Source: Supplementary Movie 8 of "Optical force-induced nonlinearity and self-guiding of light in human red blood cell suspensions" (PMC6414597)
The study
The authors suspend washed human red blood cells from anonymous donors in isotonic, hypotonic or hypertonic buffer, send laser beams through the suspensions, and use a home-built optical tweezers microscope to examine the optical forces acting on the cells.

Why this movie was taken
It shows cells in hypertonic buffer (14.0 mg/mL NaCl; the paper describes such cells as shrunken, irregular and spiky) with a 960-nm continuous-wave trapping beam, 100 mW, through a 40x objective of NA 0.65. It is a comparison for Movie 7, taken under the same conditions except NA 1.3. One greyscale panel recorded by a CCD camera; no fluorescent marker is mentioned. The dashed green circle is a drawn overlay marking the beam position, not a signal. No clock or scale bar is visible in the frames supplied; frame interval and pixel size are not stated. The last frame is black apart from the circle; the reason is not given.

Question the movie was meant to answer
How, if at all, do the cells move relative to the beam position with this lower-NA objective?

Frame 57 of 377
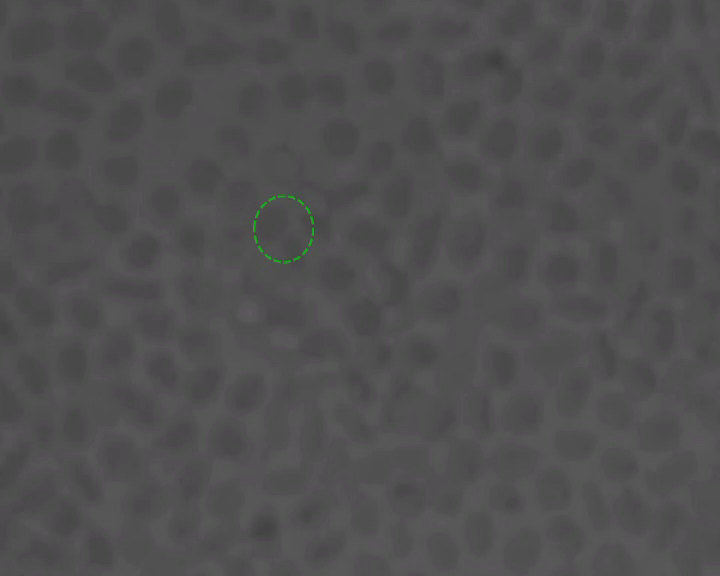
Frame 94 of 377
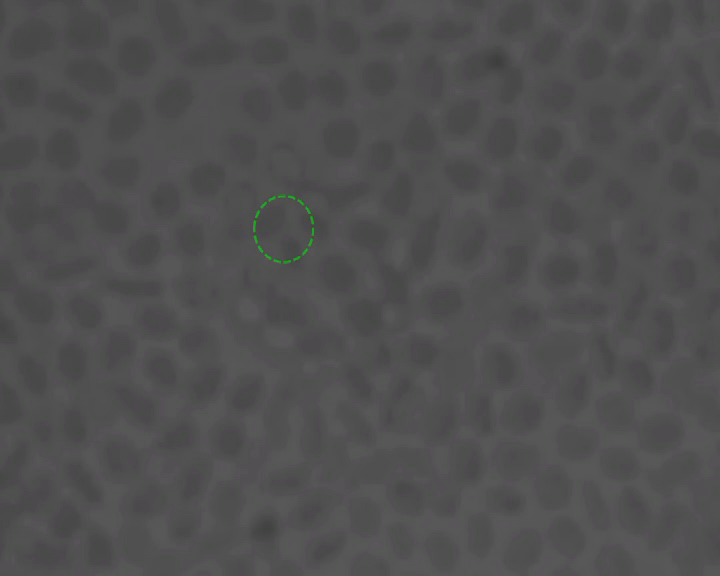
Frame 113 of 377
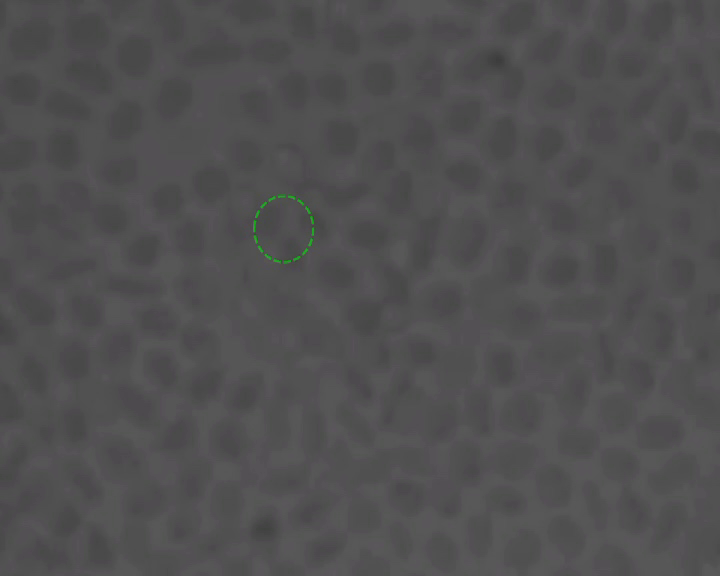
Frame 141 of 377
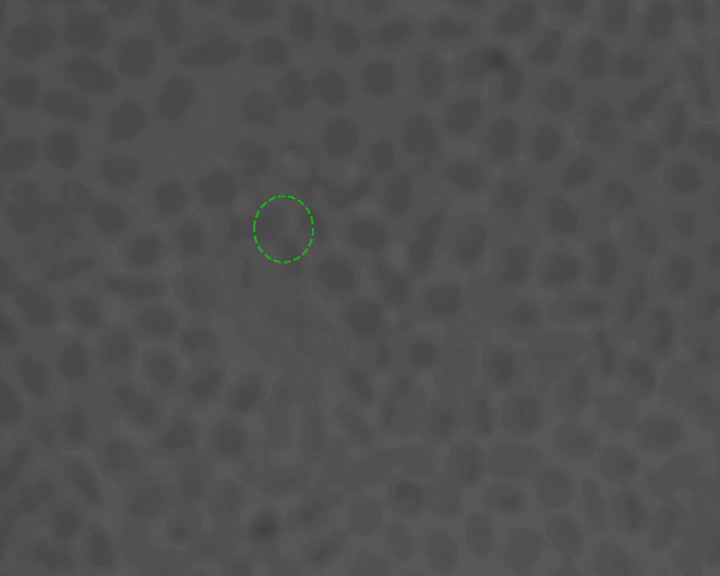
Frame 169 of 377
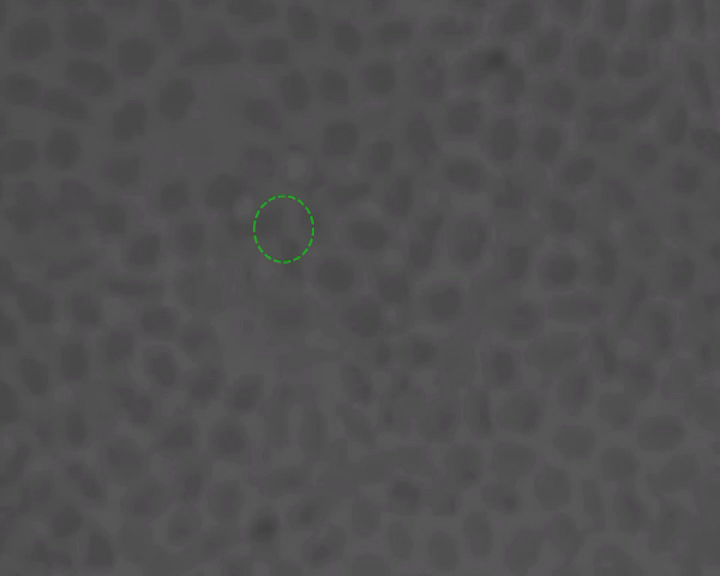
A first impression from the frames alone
Cells arrive one after another, pale or reverse contrast, and vanish without piling up. Seen: several cells lose contrast near the beam. The body just above the beam goes from dark to ring to bright patch and is gone by about frame 258. The bordering flank cell dims to a grey remnant by about frame 294. The cell from well above darkens, pales and is gone by 337, and a new bright centre appears at nearly the same spot by 364. Other cells move up behind them, yet visible cell area near the flank falls. Known: transparent cells reverse contrast when they cross focus, and a low-NA beam confines weakly along its axis. Inference: the beam takes cells out of the layer, drawing them in sideways and then moving them along the axis, so it works as a pump and not as a trap. Repetition at one place makes spontaneous tumbling less likely.

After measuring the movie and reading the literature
Red cells pale near a weak laser trap
Two to five of about 24 tracked red blood cells near a weakly focused infrared laser lose most of their contrast, against none of about 119 farther away, while other cells crowd around the beam; whether the faded cells are pushed out of the layer, slip over neighbours or tilt cannot be told from this film.

The film has no height information, no beam-off period and no second recording under the same conditions, so the pump cannot be tested. What can be tested is whether cells fade near the beam more than elsewhere. They do, in small numbers.

Of 24 dark cells starting within 150 pixels of the beam, 2 lose most of their contrast, against 0 of 119 farther out (p = 0.027). Looser settings give up to 7 near and at most 1 far; the strictest detection setting leaves only 1 or 2 near, often not significant. A separate search finds four spots that brighten and then return, all near the beam. The clearest is a pale ring above the beam that becomes a bright patch by frame 201, moves inward and is gone by about 260. Others from the upper left and from above fade in turn. The flank cell dims too, but overlaps the drawn circle. Drift is below half a pixel.

The claim that cells vanish without piling up fails. Dark area rises in the circle and at 50-75 pixels as it falls at 75-125 pixels. Total dark area within 150 pixels is nearly constant, down 2%. Yet separately detected dark cells there fall from 24.4 to 18.5 on average, while control discs hold steady, and cell-free area grows. Removal would do this; so would overlap, merging of crowded cells, or cells turning edge-on. The cells vanish about 1.5 cell widths from the circle centre, and a resident body stays inside it.

Three routes fit: a push along the beam (28%), slipping over or under neighbours (32%) and tilting in place (30%). Tilting is a serious rival: Movie 5, at 960 nm but NA 1.3, shows cells edge-on and stacking, as ray optics predicts. Tumbling, drift and codec effects are unlikely alone. Heating is not excluded as the driver.

The authors already state that, at NA 0.65, cells drawn in by 532-nm light are pushed out of the observation plane, and call it self-cleaning. Two of five other movies opened, both at 532 nm, show clear vanishing; neither other 960-nm movie does. Their Fig. 3 shows only NA 1.3, and Fig. S1 draws the general idea of cells moving inward and forward. Modelling elsewhere expects weak axial confinement of red cells. What is left as new is one 960-nm recording with a few local fades and an unproved mechanism: a modest extension of a reported effect.

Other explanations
1. Tilting in the layer (about 30%). For: a single-beam trap turns a flat red cell edge-on by calculation (PMC9867239); Movie 5 at 960 nm, NA 1.3 shows cells edge-on and stacked at the circle; edge-on cells also have less projected area. Against: cell A is a round bright patch and then disappears; hypertonic cells are irregular.
2. Slipping over or under neighbours with no sustained axial transport (about 32%, the rest of the 60%). For: dark area gained inside 75 px offsets that lost at 75-125 px; crowding also merges detections. Against: needs height, untested.
3. Pump (about 28%). For: near-beam cell counts fall 24.4 to 18.5 and flat area grows. Against: dark area -2% only.
4. Spontaneous tumbling (about 5%). Against: 0 of 119 far fades, no far bright transients. Far cells are crowded and slow, so not a perfect control.
5. Drift, focus, codec (under 5% as sole cause). Drift at most 0.4 px; far contrast ratio 1.0. The codec may erase faint remnants.
Heating or convection as the driver is not excluded: no beam-off control.

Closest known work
Nearest: PMC6414597 (opened; the source). Same setup and same pull-in-then-push-out at NA 0.65; differs in wavelength (532 nm). Left as new: one 960-nm recording with a few local fades, mechanism unproved. PMC13671685 (passages opened): simulated deformed red cells are held laterally and in orientation, axial force weak and scattering-dominated; no crowd. PMC9867239 (passages opened): flat red cell turns edge-on, axial trapping needs cell weight, NA 1.3. PMC12007102 (abstract only): weakly focused beams hold nanoparticles transversely and push them along. PMC9391334 (abstract only): waveguides in sheep red cells.

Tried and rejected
My first reading, that near-beam cell number does not fall, was based on single images (44 to 41 within 200 px) and is withdrawn: 8-image averages with matched discs show a near-beam fall. One further disc, upper left at (150,160), also falls (25.1 to 21.0 cells, flat area 17.3k to 22.9k), but it overlaps the responding flank and is not a control.
Optical-flow convergence came out at (336,224), right of the circle; motion is mostly from the upper left (29.8 px against 2-6 px elsewhere), so the fit is biased and no misplaced circle is claimed. Raw lost tracks rejected: far tracks drop out too (16 of 105 beyond 200 px). Flat area alone rejected as proof of loss: compaction also makes it, and it includes smooth cell interiors; it does rise in Movie 10, where clearing is visible. The frame-by-frame bright-patch list was not used as an event count, because gaps between cells are also bright.

